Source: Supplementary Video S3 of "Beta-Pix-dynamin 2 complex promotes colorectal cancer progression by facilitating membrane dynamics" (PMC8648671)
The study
The authors work with human colorectal cancer cell lines and ask how βPix, a guanine nucleotide exchange factor for the small GTPase Rac1, and Dynamin 2 (Dyn2), a large GTPase, are involved in membrane dynamics, migration and invasion.

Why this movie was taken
To follow both proteins in the same living cell. An SW480 cell co-transfected with βPix-RFP and Dyn2-GFP is filmed under EGF stimulation. By the general methods, cells sit on Matrigel-coated glass, are serum-starved for 12 h and given 100 ng/ml EGF (60x oil objective). Four panels show the same cell: top left βPix-RFP (grey), top right Dyn2-GFP (grey), bottom left merge (βPix red, Dyn2 green, overlap yellow), bottom right DIC (transmitted light). One frame per minute for about 3 h; the clock is printed as h:min:s. When EGF was added relative to time zero is not stated. Scale bar 20 µm.

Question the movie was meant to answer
Where in the cell are βPix and Dyn2 over time, and how, if at all, does their distribution relate to what the cell edge does?

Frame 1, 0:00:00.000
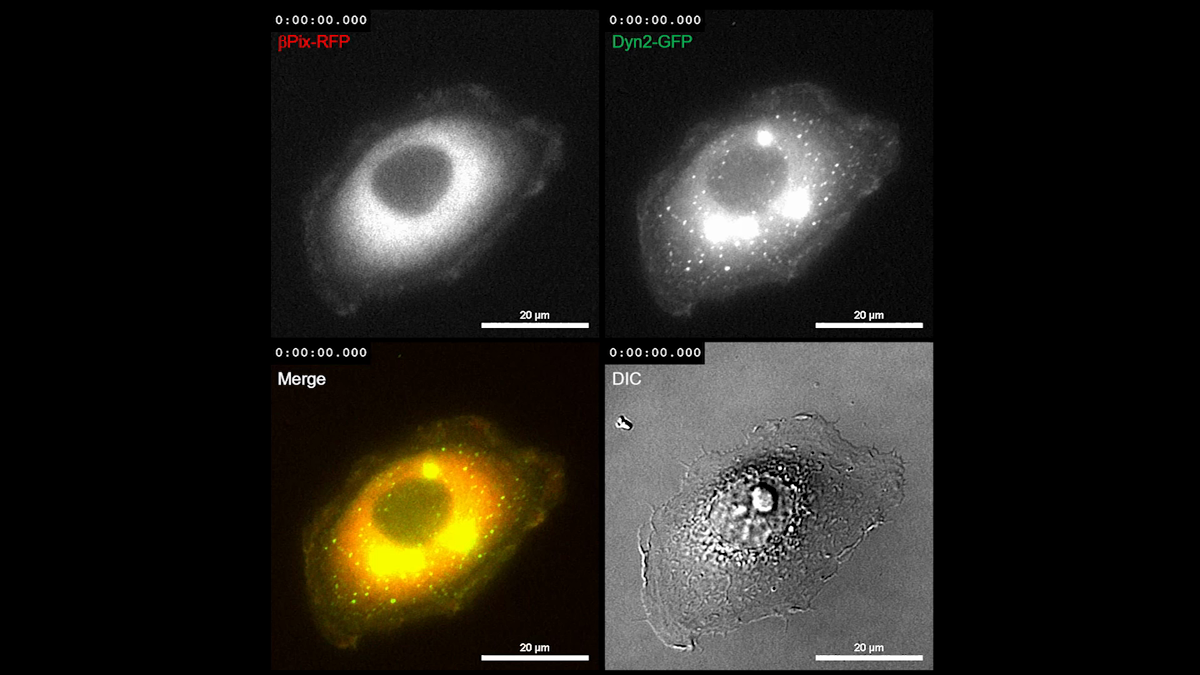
This SW480 colorectal cancer cell moves its edge by turning actin assembly on and off beneath the membrane. EGF receptor signalling activates Rac1 through exchange factors such as βPix, and Rac1 drives the branched actin that pushes out lamellipodia and ruffles. Dyn2 is best known for cutting endocytic vesicles from the membrane, but in other cells it also binds actin regulators and works in ruffles. The movie asks whether the two meet where the edge is active.

At time zero the cell is well spread and has no single dominant front: a thin lamella surrounds the thick, organelle-rich centre, with short spikes and thickened, probably ruffling, stretches of margin on several sides. βPix is mostly a diffuse cytoplasmic pool that is low in the nucleus. It looks brightest around the nucleus partly because the cell is thickest there, yet faint patches already mark the rim. Dyn2 shows the same weak rim, plus scattered puncta, probably clathrin-coated pits or vesicles, and large perinuclear masses that may be Golgi or endosomal membrane, or overexpressed protein clumping. βPix forms no matching puncta or masses, so the central overlap reflects its diffuse pool beneath saturated Dyn2 rather than shared structures. The faint shared rim signal is the baseline to watch; whether EGF is already acting is unknown.

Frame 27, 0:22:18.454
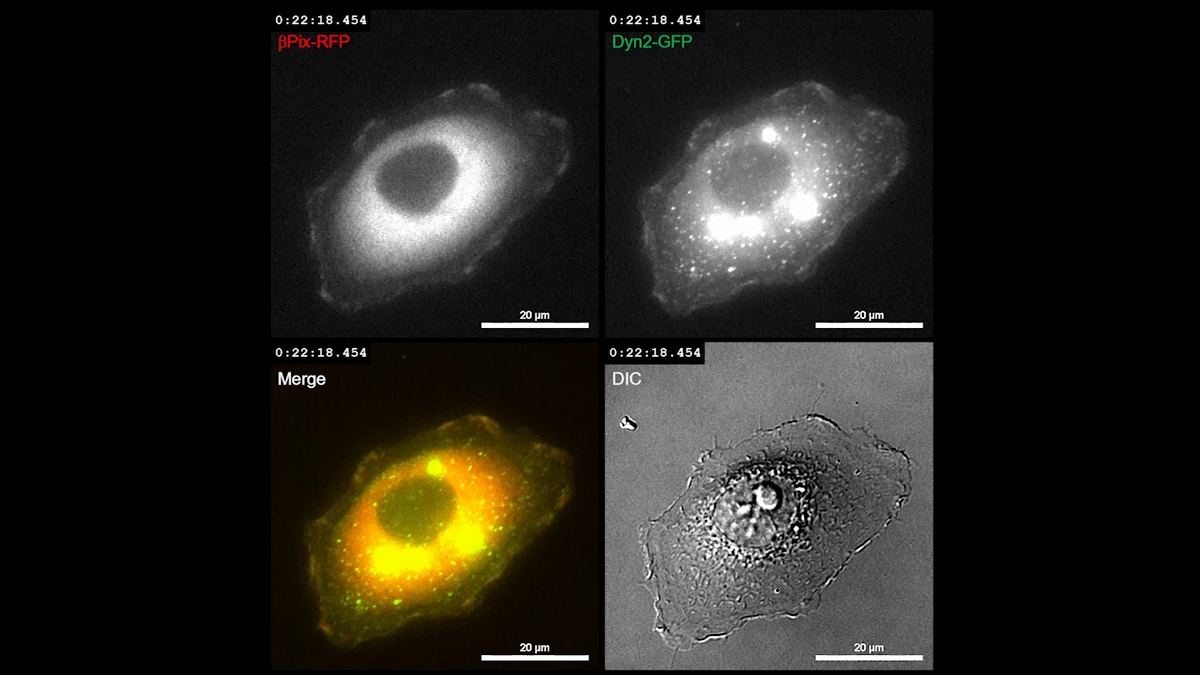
The cell is remodelling its margin locally without migrating: the nucleus stays within about half a micrometre once field drift is allowed for, while stretches of edge fold, push out or pull back. βPix and Dyn2 rise together at several of them. Shared patches appear first at the cell's right-hand tip, are clear on the small upper-left protrusion by about 11 minutes, and now mark the upper margin and left corner, where DIC shows thickened, probably ruffled edge. The lower-left side draws in by under a micrometre.

The largest net movement is elsewhere. From about 16 minutes the concave shoulder between the upper margin and the tip pushes out by 2-3 µm. Most of that new edge carries little of the pair, although the tip's upper corner beside it is bright. Lamella can therefore extend without strong local enrichment.

The shifting patches suit short-lived Rac activity, with βPix probably helping to switch on Rac1 and Dyn2 perhaps acting on the same ruffles. Folded membrane also holds more of any protein, so without a volume marker co-enrichment is not proof of recruitment. Dyn2 puncta still lack matching βPix, which keeps the endocytic pool distinct from the edge pool.

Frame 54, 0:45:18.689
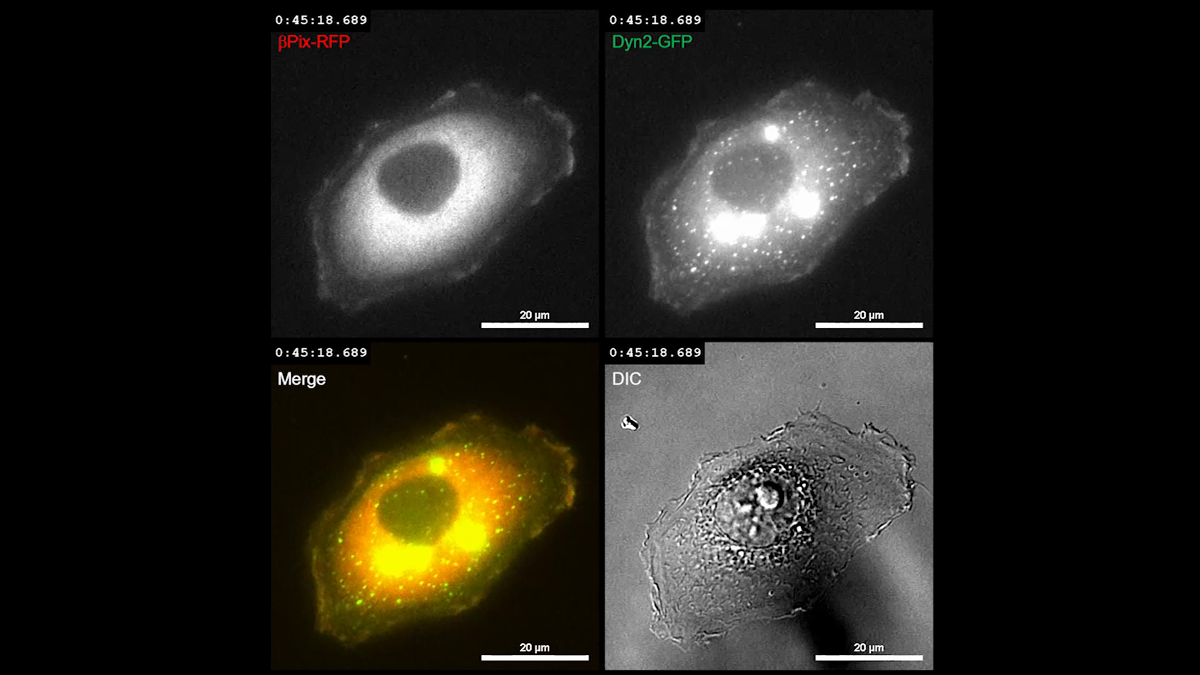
The cell keeps filling the concave shoulder between its upper margin and right-hand tip, which advances by roughly another 1-2 µm. A small tab, seen in it from about 24 minutes, carries βPix and Dyn2, but the lamella filling in around the tab has little of either. The strongest shared signal lies on the tip's rim, whose outermost point hardly advances and whose margin is folded in DIC. Shared patches also remain on the upper margin and lower-left side, so several sites work at once.

On the upper-left side, the hollow beside the earlier protrusion fills by about 37 minutes, leaving a smoother margin with modest shared signal. It opens again at 41-42 minutes, with small bright patches on the protrusion, and is smoothing once more at 45. That filling was one turn of a cycle rather than lasting spread.

Strong enrichment therefore fits folded edge better than advance alone, which keeps local membrane thickness a live explanation alongside Rac1-linked recruitment.

Dyn2 puncta keep rearranging without βPix counterparts, and the perinuclear Dyn2 masses persist, so neither looks like an obvious source feeding the rim.

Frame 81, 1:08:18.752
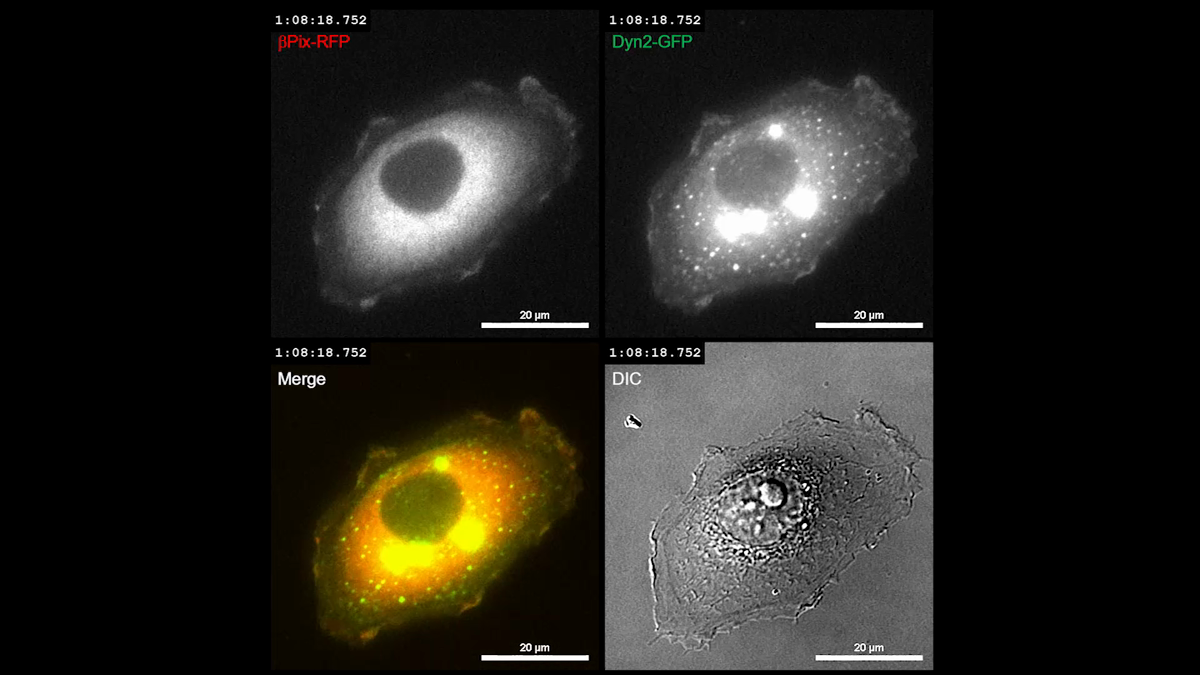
The cell finishes spreading into its concave shoulder and then begins to ruffle there. The shoulder gains another 1-2 µm and the margin from upper edge to tip becomes continuous. For most of this advance the new edge holds little βPix or Dyn2. Both rise together there after about an hour, once the tab at its outer corner has grown into a folded lobe, which becomes the strongest shared site. Extension and enrichment are thus partly separate in time. Rac1-driven extension and ruffling can also be separated in prostate cancer cells (PMC4029798), though Rac activity is not reported here.

Elsewhere, shared signal fades at the tip while both proteins brighten on the upper margin at about 53 minutes, over a thick DIC fold, and weaken there by about an hour. Patches on the lower-left corner and lower margin also come and go, so many stretches hold the pair for only minutes.

The upper-left margin draws back by 53 minutes, leaving spikes that are probably retraction fibres, then pushes out into a small protrusion rimmed by both proteins. A thickened rim could explain this. Neither protein visibly leads at this sampling, and the nucleus stays put. Dyn2 puncta still lack clear βPix partners.

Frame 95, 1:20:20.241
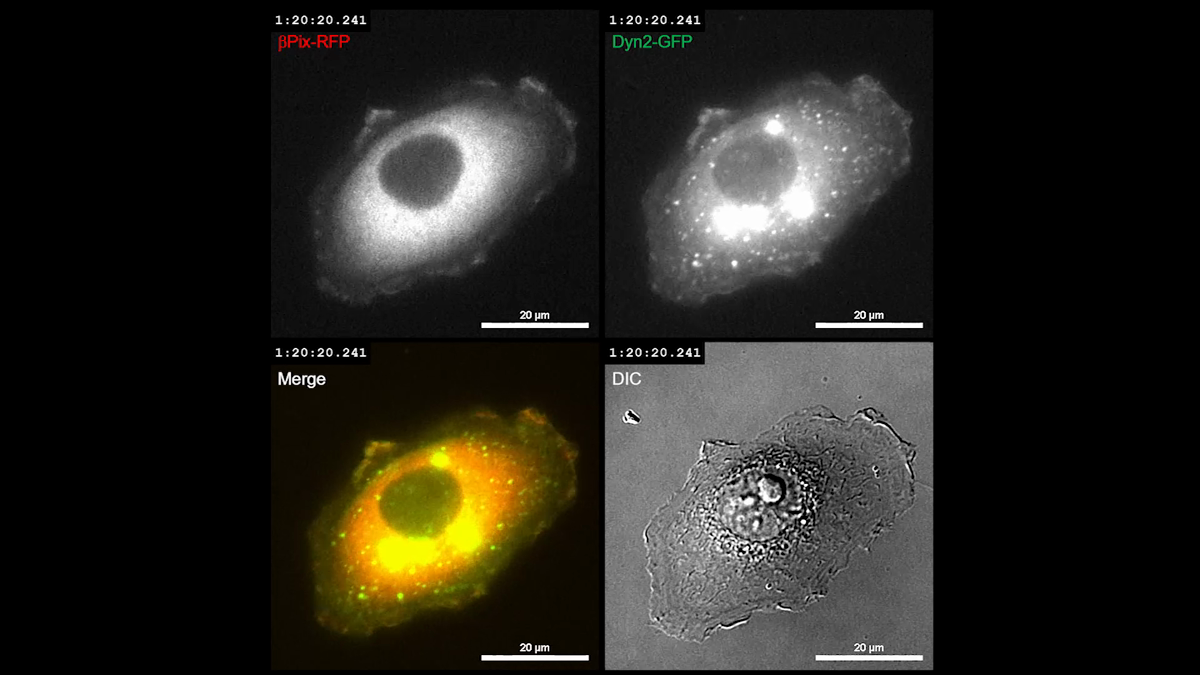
The cell keeps several edge sites active at once, and two of them outlast the patches around them. The lobe on the tip's upper flank and the small upper-left protrusion hold βPix and Dyn2 together for most of these 12 minutes, with the lobe dimming briefly early on. Some sites therefore flicker, while others are probably sustained by repeated Rac1 activation and ruffling. The upper-left protrusion brightens in both proteins from about 1:12 and becomes broader and more angular. Patches on the upper margin and the tip's right rim, by contrast, come and go within a few minutes.

The left margin behaves differently. Its thick fold flattens and its shared patches fade, while the edge first draws in slightly and then spreads outward, for a net change after drift of only about half a micrometre. Like the shoulder earlier, this thin lamella moves out with little of the pair, so enrichment again follows folded or thickened membrane more closely than outward movement. This leaves recruitment to ruffles and simple local thickness both possible. The nucleus and cell body stay put.

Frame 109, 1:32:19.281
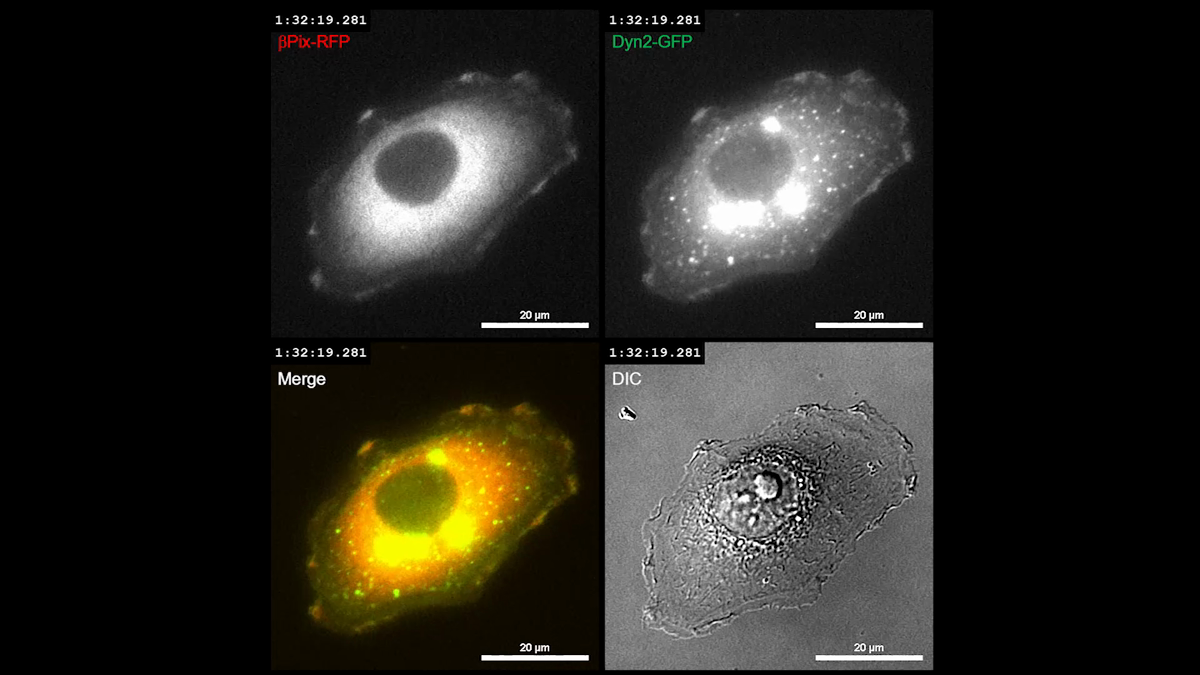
The cell shifts its edge activity from one main lobe to a ring of small sites, and βPix and Dyn2 redistribute together. On the tip's upper flank, the lobe's broad signal contracts within a few minutes to a small patch while the tip's right rim brightens. That patch nearly fades by 1:28, then lights up again by 1:30, so the site is interrupted rather than abandoned. The lower-left corner builds up, strongest near 1:30, followed by another patch on the upper margin and a streak along the lower-right flank. Local Rac1 switching could produce this pattern, but Rac activity is still unmeasured.

The upper-left protrusion is the informative site. It shrinks from a broad, angular flap into a compact knot, yet both proteins remain concentrated there. The pair can therefore stay with membrane that is drawing back or folding, whether through retained protein or piled-up cytoplasm and membrane. Edge patches are richer in βPix relative to Dyn2 than the thin lamella, but so is the thick cell body, so this ratio does not exclude thickness. The nucleus stays put, and Dyn2 puncta still lack clear βPix partners.

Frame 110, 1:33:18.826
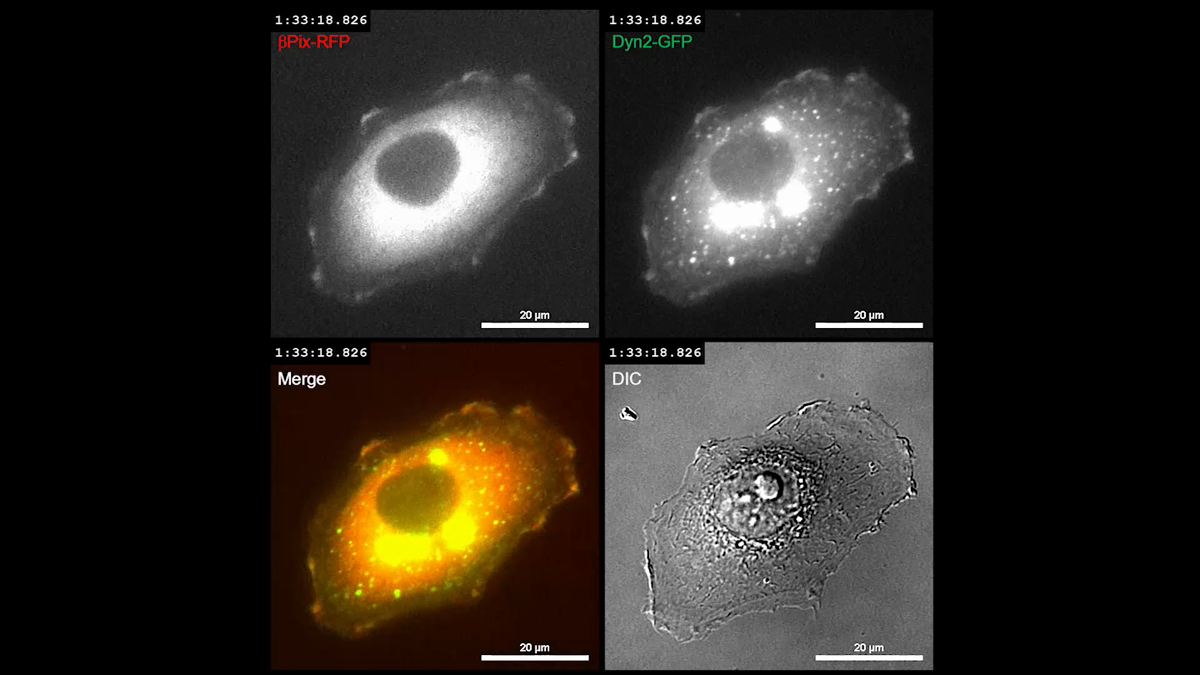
The cell re-shapes several small edge sites within one minute, and βPix and Dyn2 keep to the changing rims. At the upper-left protrusion, the compact knot opens into a broader arc, with both proteins along its outer rim and less in the membrane behind. The site I described as drawing back is therefore cycling between folding and spreading, probably through renewed Rac1-driven actin assembly, though neither Rac1 nor actin is seen here. The rim-over-interior pattern fits recruitment to the active edge, but a ruffle standing up there would look the same.

Elsewhere, the lower-right flank becomes more scalloped, its straight streak turning into a small hooked patch. A faint βPix patch appears at a newly angular corner of the lower margin, while the lower-left patch shrinks. βPix background also rises outside the cell, so the redder merge is not wholesale recruitment. The nucleus and the perinuclear Dyn2 masses stay put.

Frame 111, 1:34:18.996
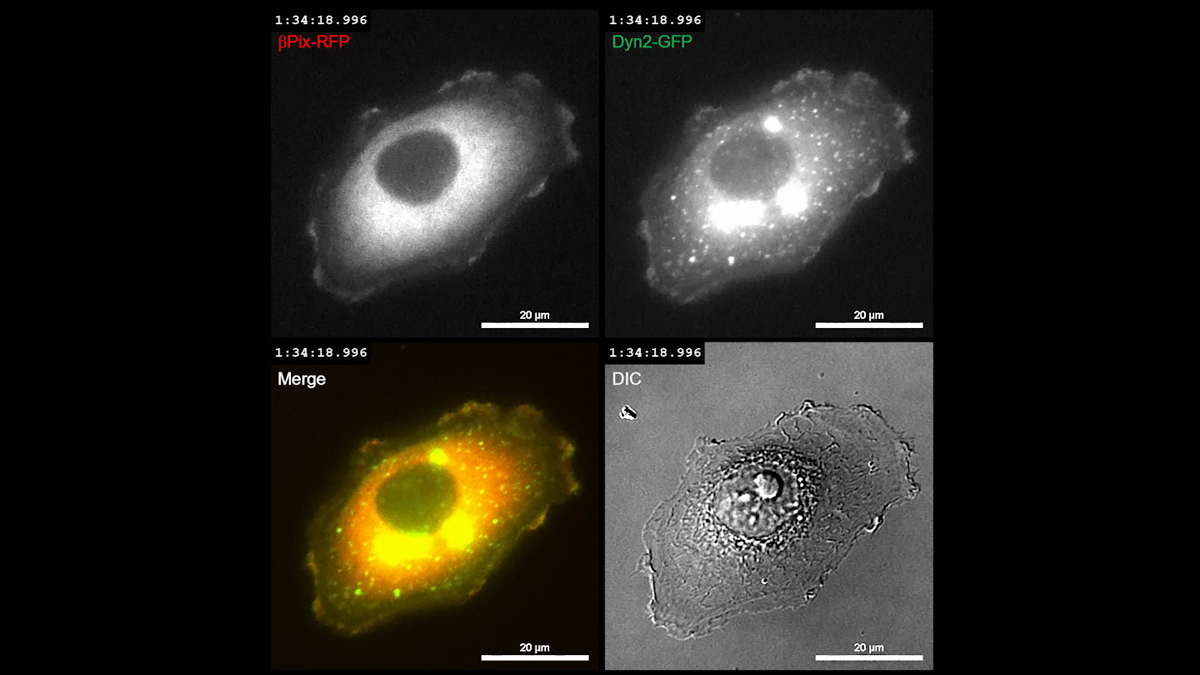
The cell re-sites its ruffling again within a minute, and βPix and Dyn2 shift together. On the lower-right flank, the small hooked patch consolidates into a compact lobe holding both proteins, and DIC now shows a thick fold there. At the lower margin, the pointed corner draws in and blunts into a small fold with a faint βPix streak, while short spikes appear beside the shared patch on the left margin.

The upper-left protrusion goes the other way: its sharp arc breaks into weaker, patchier signal, and Dyn2 spreads more evenly over a flap of similar reach. A ruffle flattening as local Rac1 activity falls could explain this, as could simple thinning of the membrane. The pair again tracks folding, without separating recruitment from thickness.

βPix background has dropped back, so the previous rise was probably an imaging fluctuation, and the less red merge is not βPix leaving the cell. The nucleus and perinuclear Dyn2 masses stay put.

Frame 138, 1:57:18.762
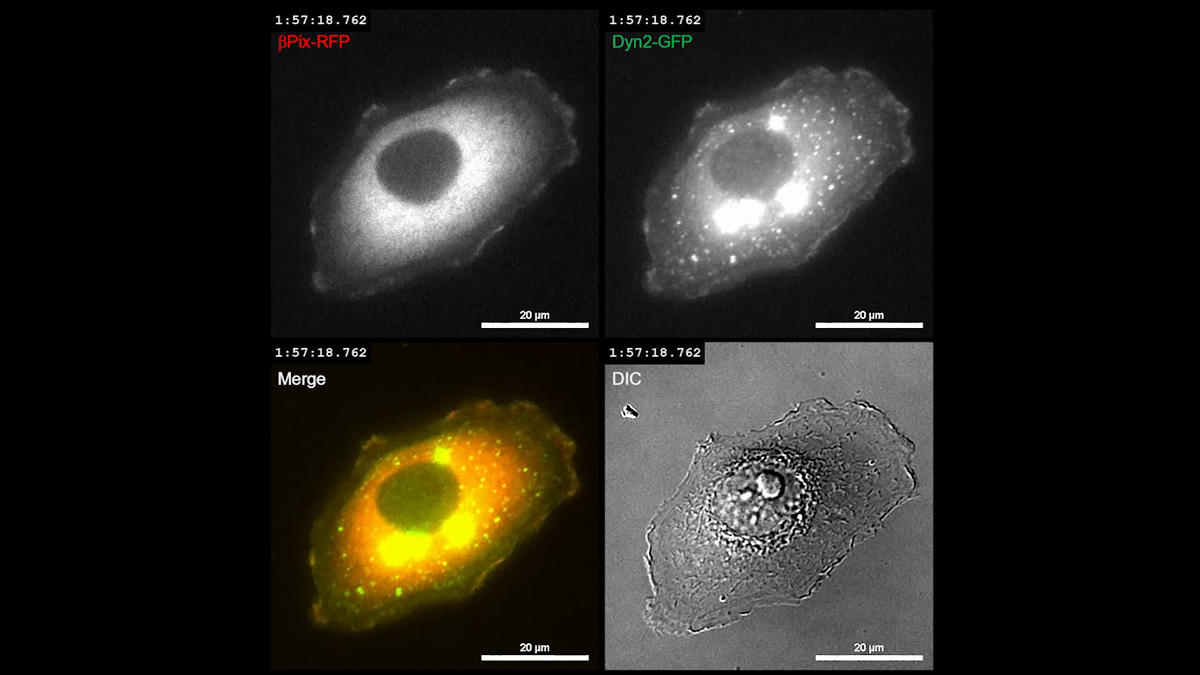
The cell keeps moving its ruffling around the rim without choosing a front. The strongest shared patches become narrower and occupy less of the margin, but folding has not ceased: at 1:57 DIC shows a long thick fold along the left margin, with a shared βPix and Dyn2 patch on it. The lower-right lobe has lost its signal by about 1:42. The tip narrows to a point bright in both proteins near 1:46, then broadens again. By 1:53 both proteins have brightened along the upper margin and lower-right flank. At 1:57 the upper arc has fragmented, while narrow streaks line the flank and the tip's rim.

The upper-left protrusion still carries the pair, though less strongly, supporting repeated ruffling at a persistent site. Its position may be favoured by local adhesions or signalling, but neither is labelled. Streaks along fairly flat edges hint that enrichment does not need a large fold, although a thin upright ruffle could produce them.

The largest perinuclear Dyn2 mass goes on rounding up, a slow change under way since the start, without matching βPix or an obvious link to edge activity. The nucleus stays put.

